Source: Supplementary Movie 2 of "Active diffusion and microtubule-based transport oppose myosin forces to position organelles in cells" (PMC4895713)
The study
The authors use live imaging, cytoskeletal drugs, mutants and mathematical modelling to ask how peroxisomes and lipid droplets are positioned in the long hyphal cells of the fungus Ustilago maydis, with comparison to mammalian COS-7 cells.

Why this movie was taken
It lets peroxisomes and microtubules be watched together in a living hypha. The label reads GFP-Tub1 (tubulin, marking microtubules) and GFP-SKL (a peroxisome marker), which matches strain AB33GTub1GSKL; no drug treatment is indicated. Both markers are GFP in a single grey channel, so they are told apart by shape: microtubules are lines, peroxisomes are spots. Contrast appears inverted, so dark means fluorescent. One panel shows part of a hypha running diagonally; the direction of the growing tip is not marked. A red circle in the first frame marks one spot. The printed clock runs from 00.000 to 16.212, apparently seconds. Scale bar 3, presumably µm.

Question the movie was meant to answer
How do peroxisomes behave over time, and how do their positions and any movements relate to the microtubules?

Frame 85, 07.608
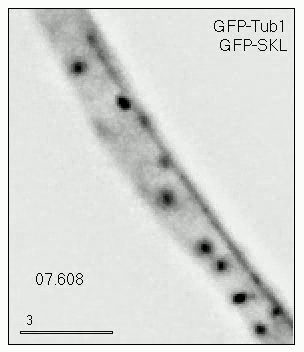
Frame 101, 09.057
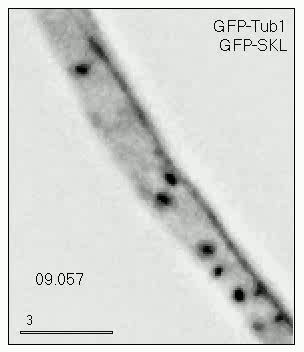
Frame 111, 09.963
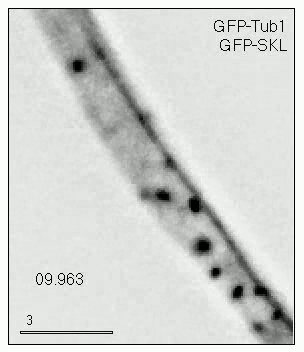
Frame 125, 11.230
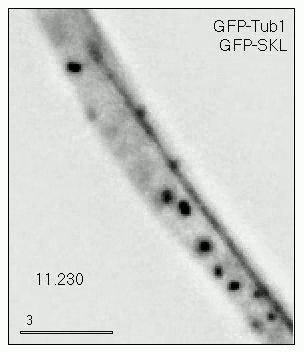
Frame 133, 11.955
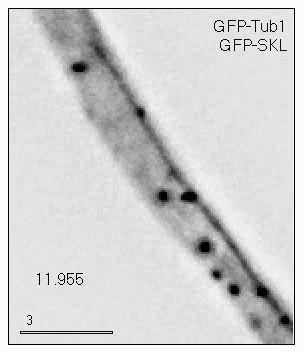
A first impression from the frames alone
The runner's stalls coincide with faint spots already resident on the track. Seen: the runner has three clear stalls. The first, from about 5.4 s, is beside a body already on the upper track. The second, at 8.5-8.8 s, is at the lower faint resident spot, seen there from about 6 to 7.8 s. The third, from about 13.9 s, is where the middle resident spot sat from about 6 to 12 s. The follower's slow phase at 4.3-4.6 s also falls near the lower site. The runner passes the middle site twice without stopping, so the sites do not always block. Inference: the spots could be docked peroxisomes or endosomes, microtubule crossings or overlap ends that raise the chance of a pause. The notes describe stalls and residents but do not link them. With few events, chance remains a serious alternative.

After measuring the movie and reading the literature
Peroxisome stalls not shown to need track spots
In one movie of a fungal cell, one peroxisome slowed or stopped six times on its way along a microtubule, and four of the six places were close to recurring faint spots, which is no more than chance would readily give.

The claim needs two tests that cannot be run here: many runs with pause positions compared with spots, and separate colours to identify the spots. With one runner in one movie, the tests I could run do not show a link.

What is seen. The runner travels back and forth on a microtubule bundle and slows or stops six times. Three of the six were listed by the first reader. One of those, at 8.5-9.3 s, is a slowdown to about 1 µm/s, and one stall of nearly two seconds, at 10.1-12.0 s, was left out. Faint spots recur at seven places on the track. In two of the three listed stalls the spot had faded or slipped from the line before the runner arrived, though it may have gone out of focus. At the two main sites, the runner passed without stopping in four of six encounters.

Four of six slow events lie within 0.26 µm of a recurring spot, but the spots are so close together that chance gives 0.41 per stop, P=0.19. Slower motion near spots gives P=0.08. A test with spots seen close in time gives 0.037-0.076 within 0.26 µm and 0.29-0.55 at exact position. A weak effect remains possible.

What explains the stalls is inferred. The source paper already reports switching, turning and unbinding, and cites this movie for switching; a review describes peroxisomes falling off endosomes. In two of four main events the runner moves to 0.45-0.47 µm from the microtubule, against 0.18 µm in fast motion. This suits release, but slowing began on the track in both, and over all slow frames the offset is hardly larger (0.21 µm). The sideways move may therefore follow the stop. The other two main events stay on the track, near recurring spots and bends in the microtubule. The published rates predict about two endings, so six would be more than expected, though four would not be unusual.

A local obstacle, such as a body or a microtubule overlap, remains open for those two. In worm axons vesicles both cross and pause at the same sites. Stationary peroxisomes beside the track did not predict the stops.

The other movies gave no clean test (0 of 4). Fig. 5b and Supplementary Fig. 1d were not opened as images.

Conclusion: for this one runner, stalls and spots are real, the link is unproven, and ordinary turning and release, already reported, is the likeliest but untested cause.

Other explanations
1. Resident bodies raise the pause chance (the reader's inference), about 15%. For: slowdown at site 176 with a dark remnant behind the runner and a kinked MT; near-site score P=0.037-0.076; smaller particle slows nearby; 4 of 6 events near spots. Against: 4 of 6 encounters at sites 118 and 176 pass without a stop or slowdown, spot faded or displaced in 2 of 3 named stalls, chance tests not significant.

2. MT ends, overlaps or bends, about 15% as the cause of the two on-track events. For: site 118 is faintly marked in f1-30 and bears a bump at f130-144; the MT bends at the runner at f98 and f154-175. Against: the source paper says endosomes do not typically fall off or cluster at MT ends. Not tested: MT ends cannot be told from focus change here.

3. Contact with stationary off-track POs, about 10%. For: 2 of 4 main events (pos 50 and 220) are beside such a PO; transient PO-PO connections are reported. Against: off-track signal at stops is not higher than at random positions, P=0.17-0.55.

4. Artefact, not favoured: no repeated frames. Background rises and focus changes late; this affects spot brightness, including the fading above, more than runner position.

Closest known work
Nearest for the stalls: PMC4895713 (source, passages opened): same cells; switching, turning and unbinding reported. Left over: where stalls occur relative to spots on the track, which 1 runner does not establish.

PMC5176036 (passages opened): review; POs fall off endosomes and motion stops when the endosome dissociates. No site dependence in the passages read.

Nearest for site dependence: PMC7873188 (passages opened): in C. elegans axons vesicles both cross and pause at the same sites, taken as MT ends, with retrograde pause probability about 0.24. Same pattern of sites that do not always block; different organism and cargo, and 599 events.

PMC10662051 (abstract opening only): vesicles with purified dynein and kinesin-3 show runs, pauses and reversals without regulators.

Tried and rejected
Spot-signal test against random positions: borderline in one setting, nothing at exact position. Landmark hit and shift tests: not significant. Off-track PO signal as predictor: not significant, against rival 3. Offset of all slow against all fast frames: almost no difference, against the release reading. Movie 1 stop test: P=0.03 for the link but biased, discarded. Two early views failed because the movies were not open.

